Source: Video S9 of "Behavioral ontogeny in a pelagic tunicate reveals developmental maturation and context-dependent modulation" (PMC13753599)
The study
The authors film larvae, juveniles and adults of the planktonic tunicate Oikopleura dioica, track body points with DeepLabCut, and use unsupervised analysis and a hidden Markov model to sort posture and movement into states.

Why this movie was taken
It is an example clip of juvenile behaviour assigned by the model to one hidden state, called S5. Juveniles (about 16-18 h after fertilisation, kept at 13°C) came from a wild-derived culture; no genetic modification, drug or fluorescent marker is described. They were filmed with a monochrome camera under infrared light in a circular agarose arena filled with seawater, 10 mm across and 3 mm deep. The view is a single grey-scale panel of the arena, without clock or scale bar. Recordings were made at 30 frames per second; the playback rate of this clip is not stated. The paper does not say which dark specks are animals or debris.

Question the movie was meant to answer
What do the body, tail and path of a juvenile look like during this model-defined state?

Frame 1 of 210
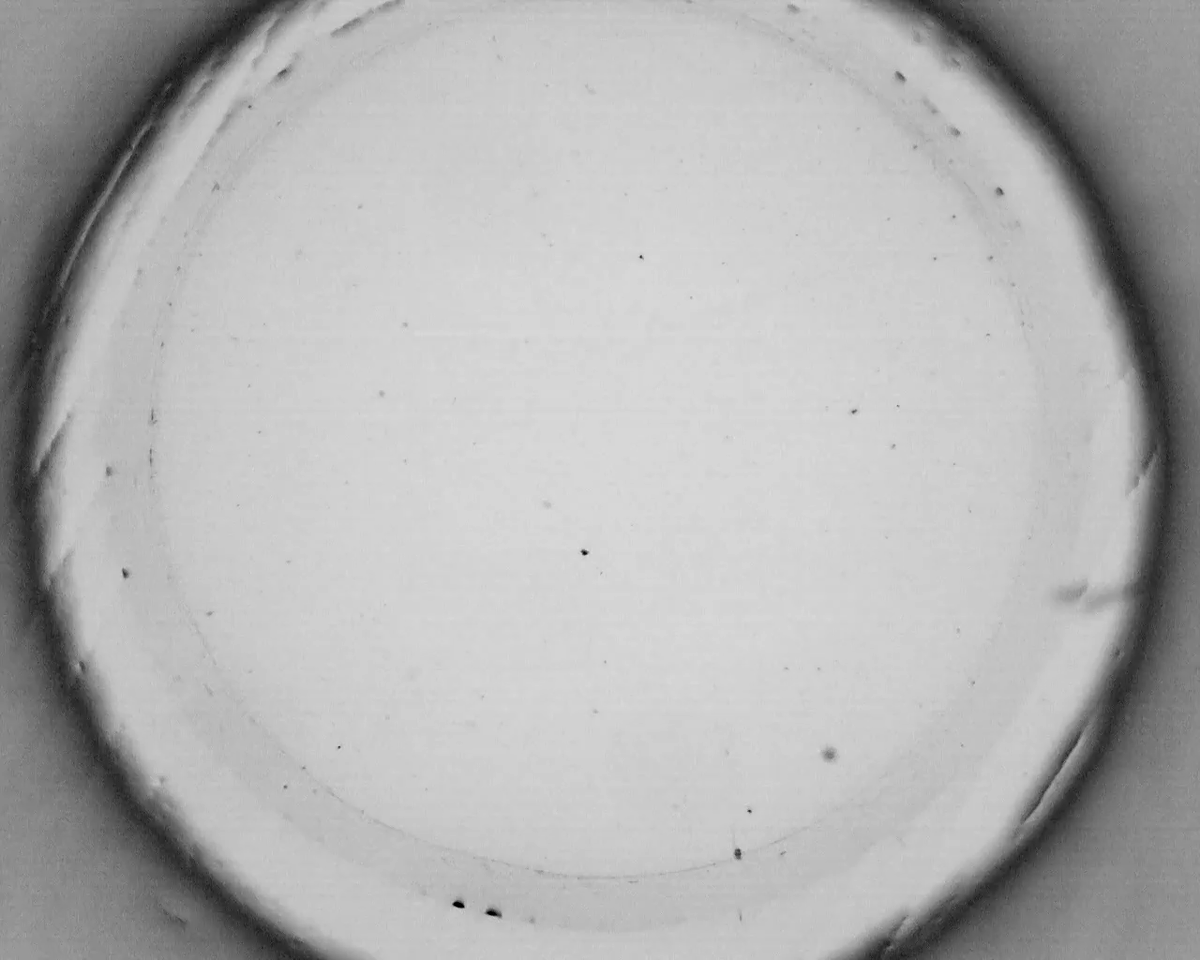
The system is a juvenile *Oikopleura dioica*, a tunicate that keeps its swimming tail for life. From other work, a compact trunk holds the brain, the balance organ (statocyst), the gut and the epithelium that secretes the filter-feeding house. The tail carries a notochord flanked by a single row of muscle cells on each side. The notochord resists shortening, so alternating contraction of the two muscle bands bends the tail and pushes water backward. Motor neurons in the caudal ganglion and nerve cord drive this rhythm, while mechanosensory cells on the trunk can alter it. By this age the tail has normally shifted its angle to the trunk, and the animal becomes able to inflate a house.

The experiment asks what combination of posture, tail beating and path the model has grouped as S5, which could reflect active swimming, slow postural change or rest.

For now the animal's state is undetermined, because one frame carries no movement. The best candidate is a compact dark body near the lower rim of the arena floor with a faint thin line extending from it, possibly trunk and tail. Other dark specks lack a clear tail and could be debris or animals seen end-on; coming displacement or bending should decide. No inflated house is discernible.

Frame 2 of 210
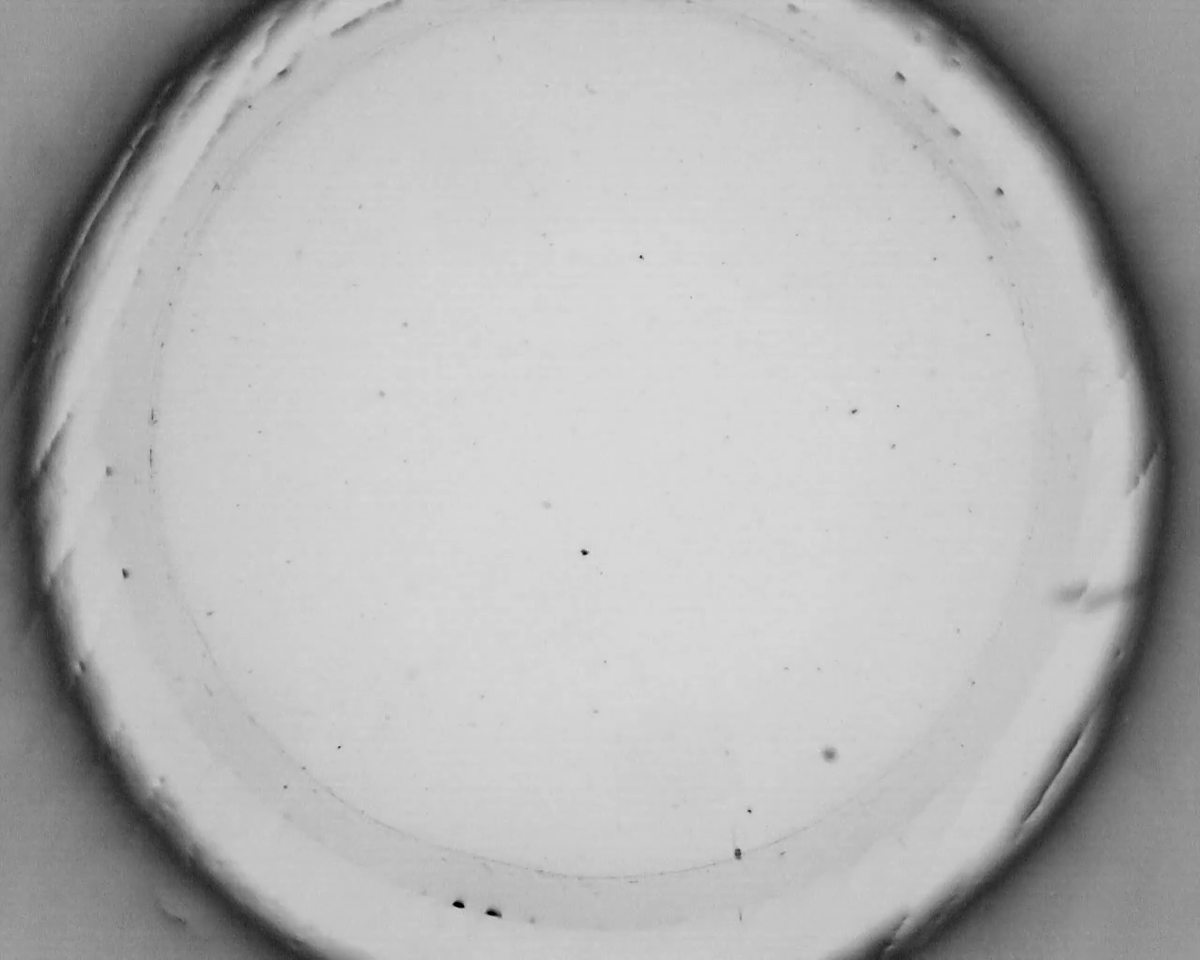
The juvenile shows no detectable swimming over this single-frame step. The candidate near the lower rim keeps its place, and the faint line beside it neither bends nor swings, while the other dark specks also stay where they were. If neighbouring frames are one recording interval apart (about 33 ms; the playback rate is not stated), an animal swimming at several millimetres per second would have shifted visibly in this 10 mm arena.

The stillness therefore argues against fast propulsion at this instant, but one step cannot separate true rest, with the tail motor neurons silent, from a brief gap between bouts or a bend too small to resolve. It also does not confirm that this candidate is the animal, since settled debris would look equally still.

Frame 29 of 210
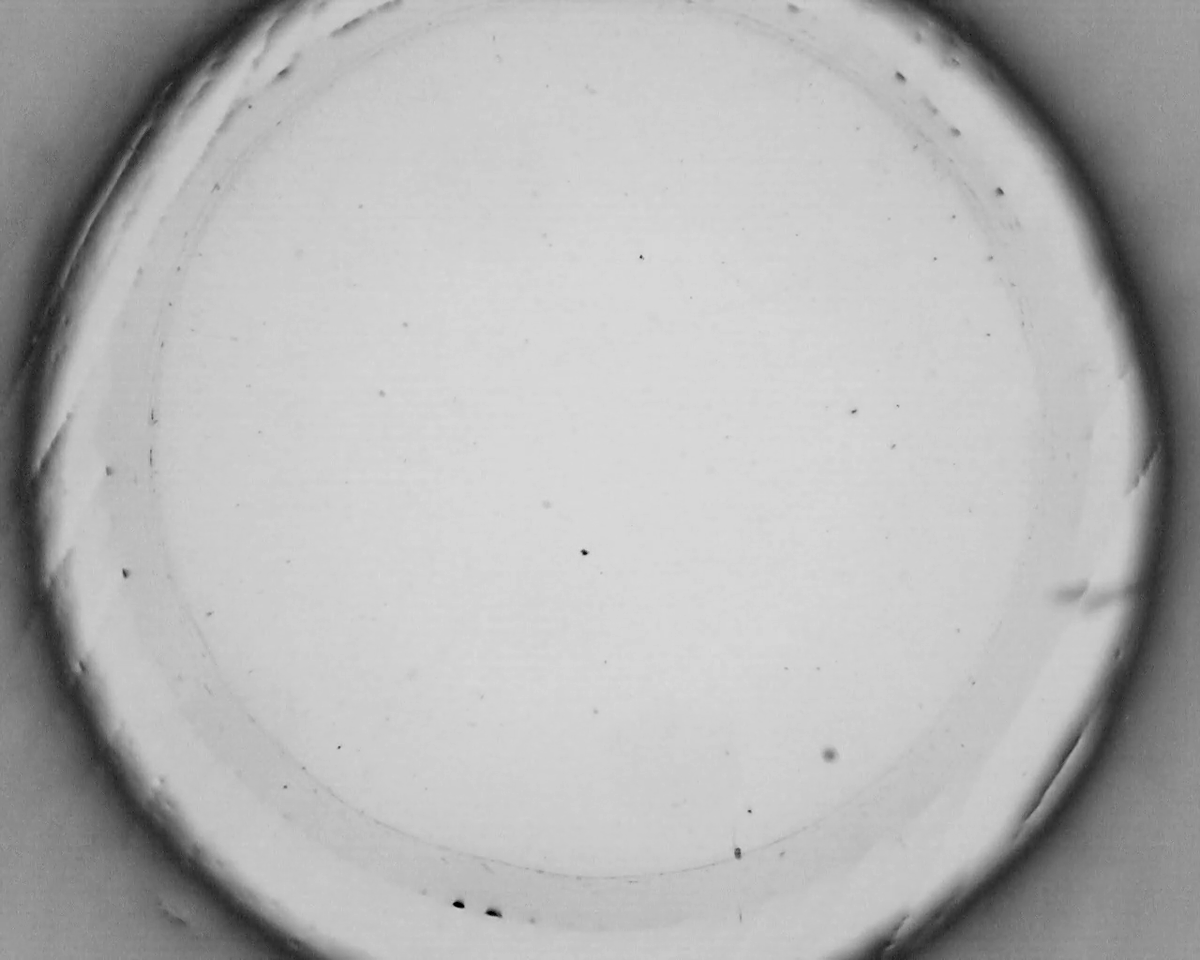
The juvenile is probably the body near the lower rim, because it alone moves: over 27 frames, about 0.9 s if these are consecutive recording frames, its trunk creeps about 5 µm toward the arena centre while the other specks stay fixed. No tail sweep accompanies this. Swimming at millimetres per second would have carried it hundreds of times farther, and would need repeated alternating contraction of the two tail muscle bands.

The tail motor circuit is therefore probably quiet, though steady muscle tone or very small bends could go unresolved. The creep argues against a body stuck to the agarose. More likely the juvenile hangs in the water or touches the floor only lightly, and is carried by slow water movement, settling or a passive pivot. So small a movement makes the identification likely, not certain, and S5 cannot yet be called rest.

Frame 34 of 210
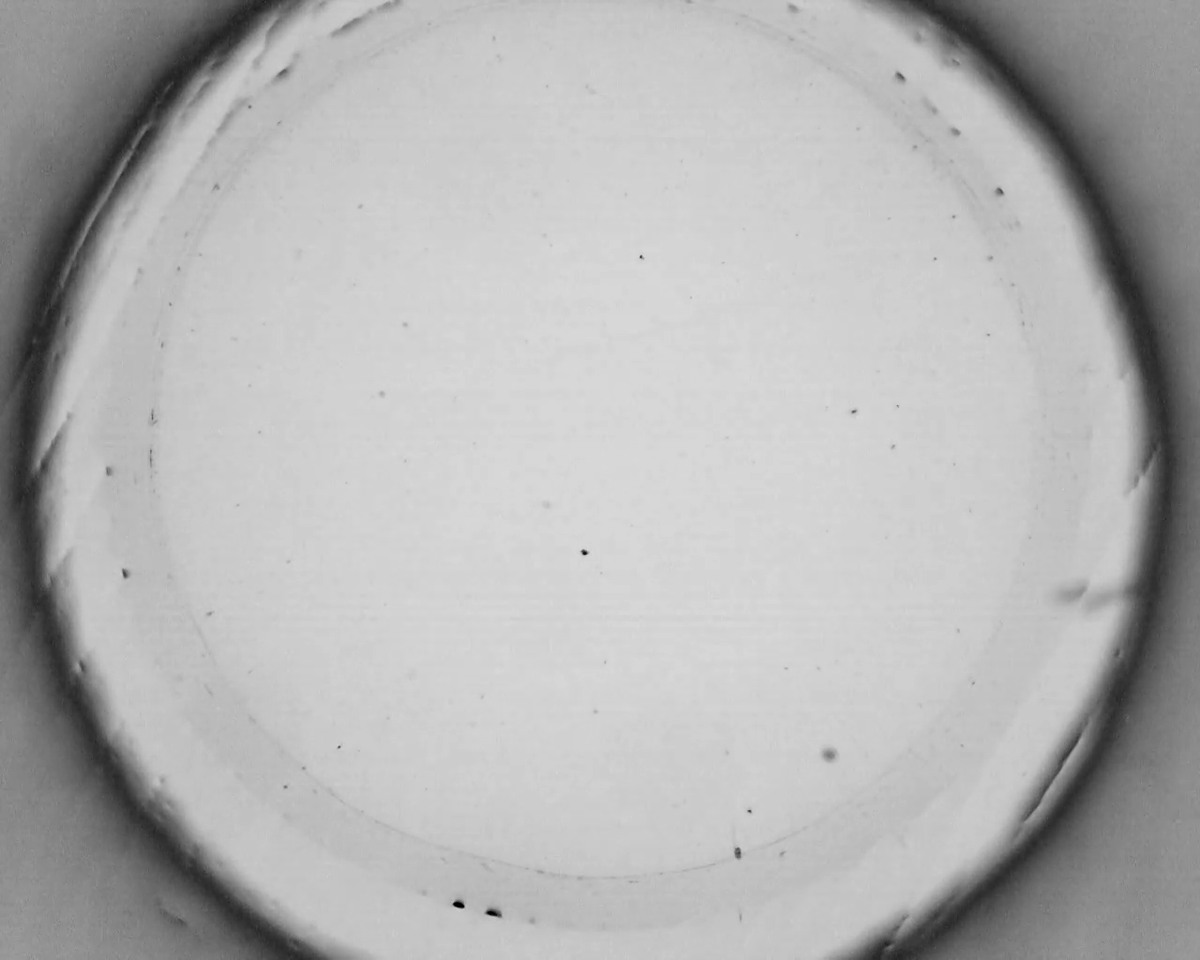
The juvenile still shows no swimming. The body near the lower rim keeps its outline through each of the five steps, about 0.17 s if these are consecutive recording frames, and the faint line beside it does not sweep to either side. Any creep in so short a time is about 1 µm, too small to separate from image flicker. This weakens one alternative to inactivity, a tail that beats but happens to be sampled at the same phase: a beating tail would probably blur or change shape between frames, and its thrust would move the trunk.

Its tail motor neurons are probably silent, or driving the muscle too weakly to bend the notochord visibly. The compact dark speck near the arena centre, which has no discernible tail, and the other specks have not moved at all since the start, so they are more likely debris than the animal.

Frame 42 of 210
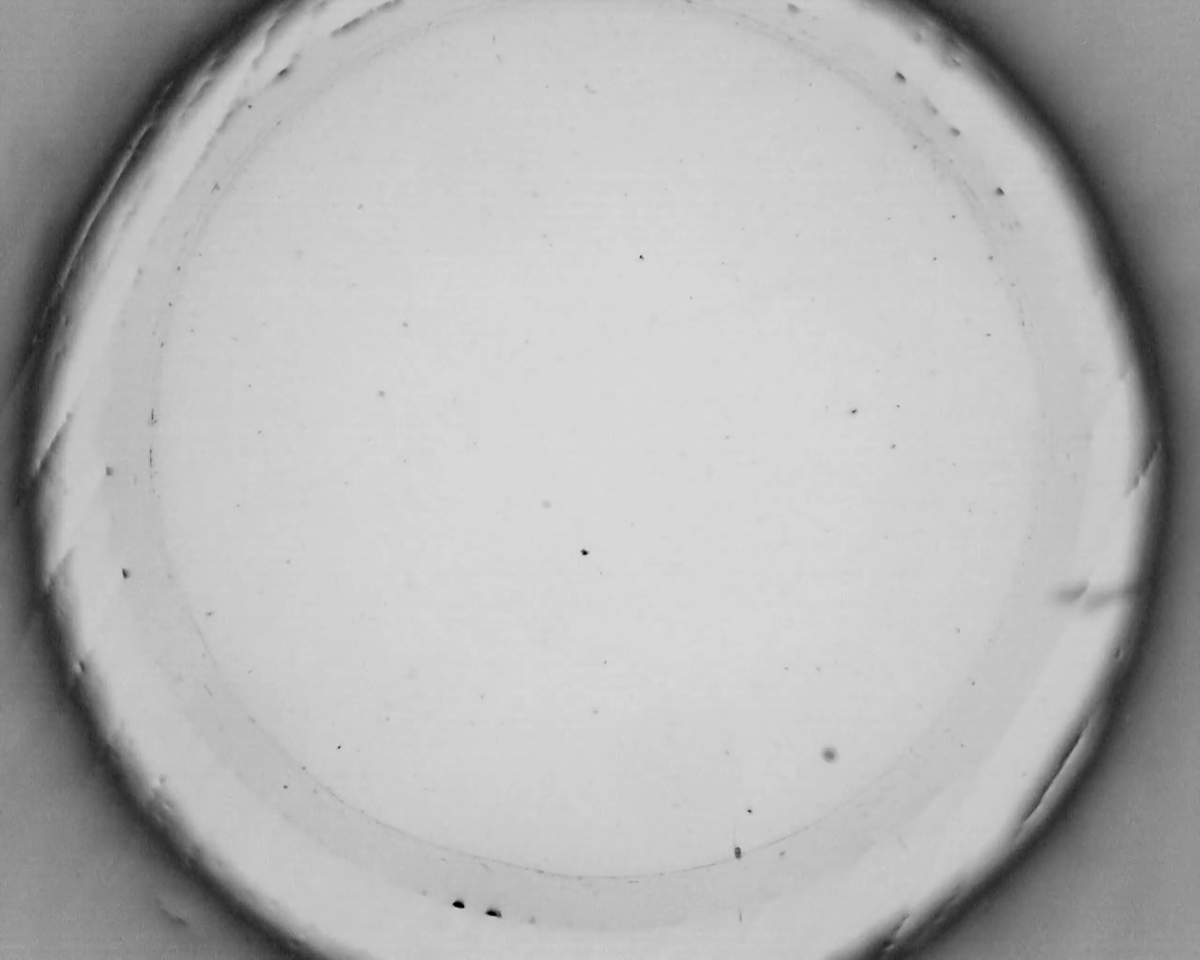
The juvenile does not swim, but its trunk creeps another 2 µm or so toward the arena centre and its outline lengthens by roughly 5%, while the speck near the arena centre and the two dark bodies on the rim stay fixed. Since the first frame it has moved about 8 µm in 1.4 s, if these are consecutive recording frames.

A rigid trunk that appears longer is probably tilting to lie flatter across the view. With no tail sweep, a passive turn in the water is the simplest cause, and the caudal motor neurons are probably not firing in rhythm. That fits a quiescent reading of S5, with the caution that a juvenile's thin, transparent tail could make small bends that do not register at this magnification. Judged against the 10 mm arena, the body is a little over 0.1 mm long, close to the roughly 140 µm trunk reported for day-1 animals [PMC10688231].

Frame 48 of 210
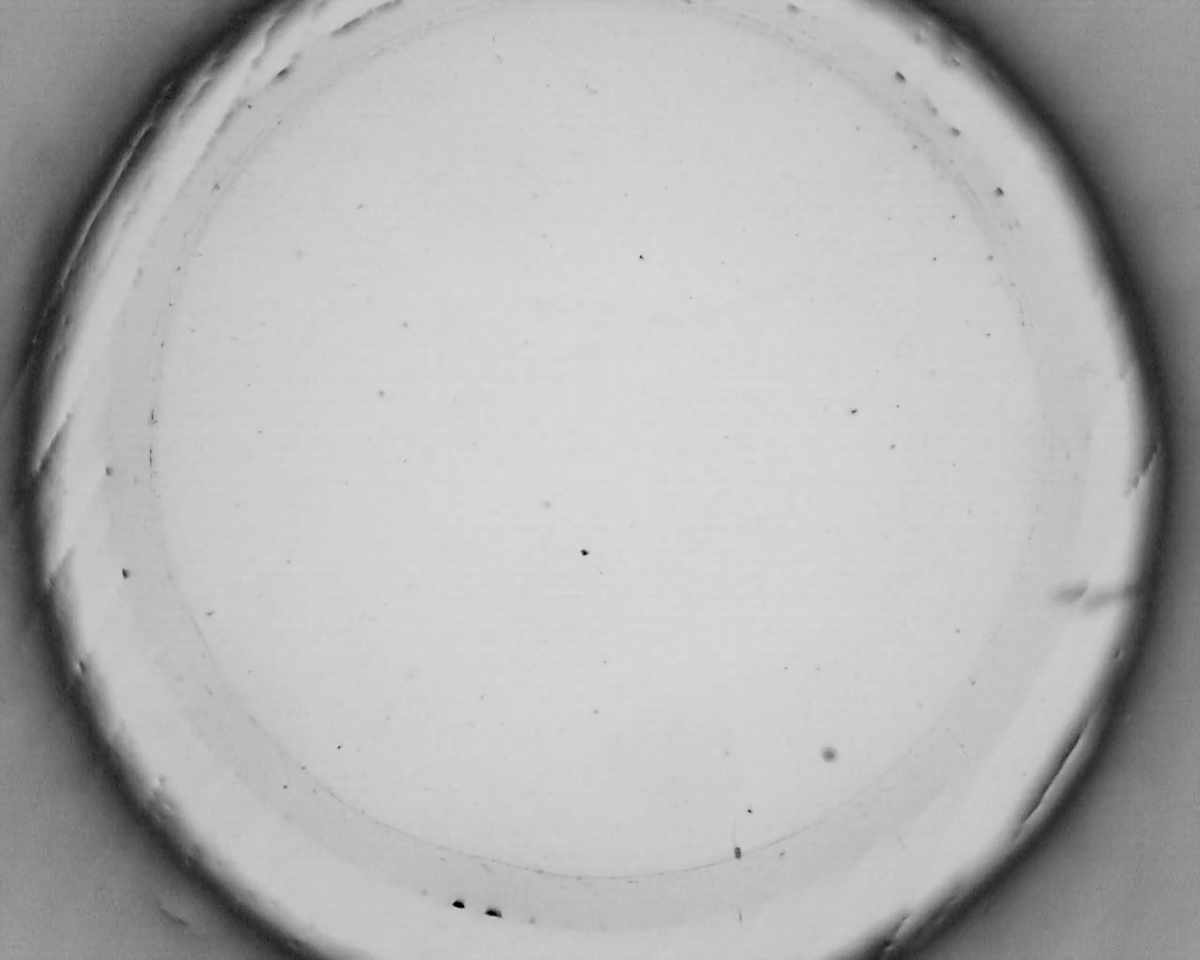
The juvenile again shows no swimming, and even its creep is not detectable across these six steps, about 0.2 s if they are consecutive recording frames. The faint line projecting from it toward the arena centre keeps its direction and stays nearly straight, with changes in contrast no larger than the compression flicker. The compact speck near the centre neither moves nor rotates.

The line is probably the tail. Its two muscle bands would then be relaxed or held at steady tone, leaving the notochord to keep the tail nearly straight without thrust. A further 0.2 s strengthens the case against S5 being continuous swimming, but not against a state made of rare bouts or of bends too small to resolve here.

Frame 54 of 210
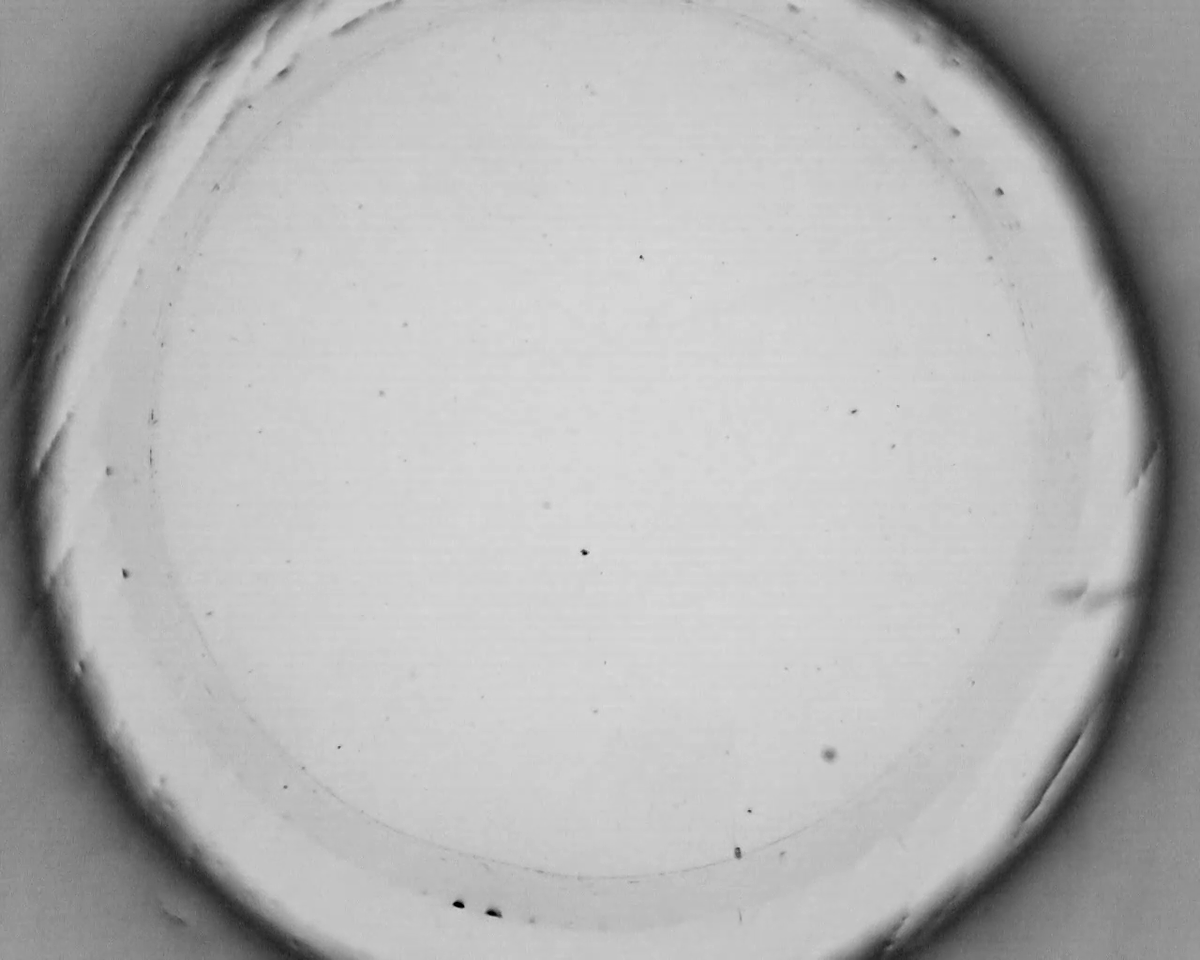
The juvenile still shows no swimming. Over these six steps its trunk moves at most 1 to 2 µm, close to the limit of detection, so the total since the first frame is about 9 µm in 1.8 s if these are consecutive recording frames. The trunk outline is now about a tenth longer than at the start, probably because the animal has slowly tilted flatter across the view.

The faint tail line is harder to see at the end of the interval. A tail lifting or twisting out of the plane could do this, but other tiny specks on the floor fade in the same frame, and the line is still present in neighbouring frames at the same angle, so compression is the likelier cause and I would not call it a tail movement.

The caudal motor circuit is probably not driving rhythmic, thrust-producing beats.

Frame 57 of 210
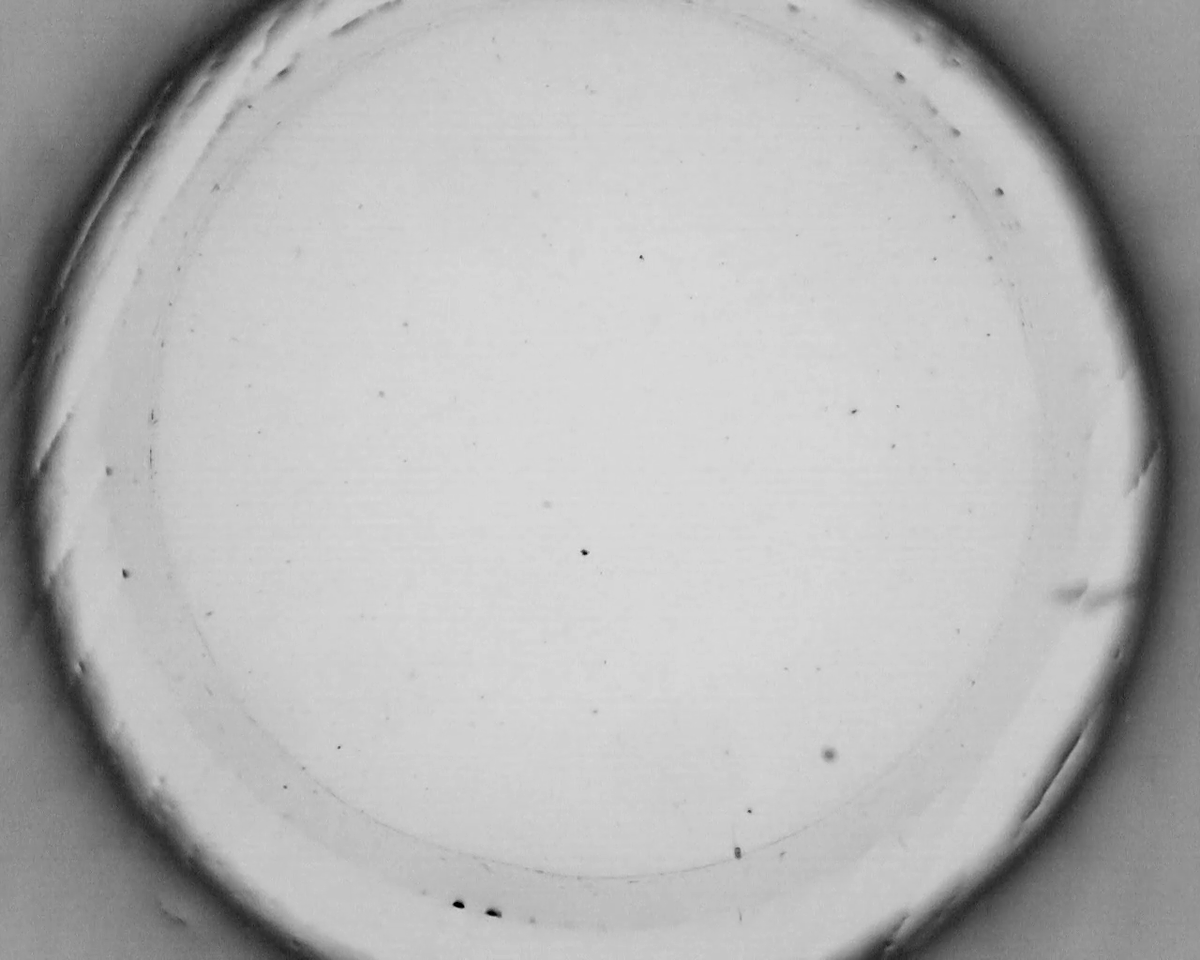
The juvenile still gives no sign of swimming, and its creep is not detectable over these three frames, about 0.1 s if they are consecutive recording frames. The tail line remains visible as a faint straight extension from the trunk toward the arena centre, distinct from the edge of the arena floor, which crosses beside the trunk. It makes no sweep.

In other work, an *Oikopleura* tail at this stage is several times longer than the trunk, whereas the visible line is only about twice as long. The tail is therefore probably tilted or only partly in focus, which would suit an animal hanging in the water.

The unmoving speck near the arena centre and the two dark bodies on the rim have no such line and are probably debris. A quiet tail motor circuit remains an inference from the lack of bending.

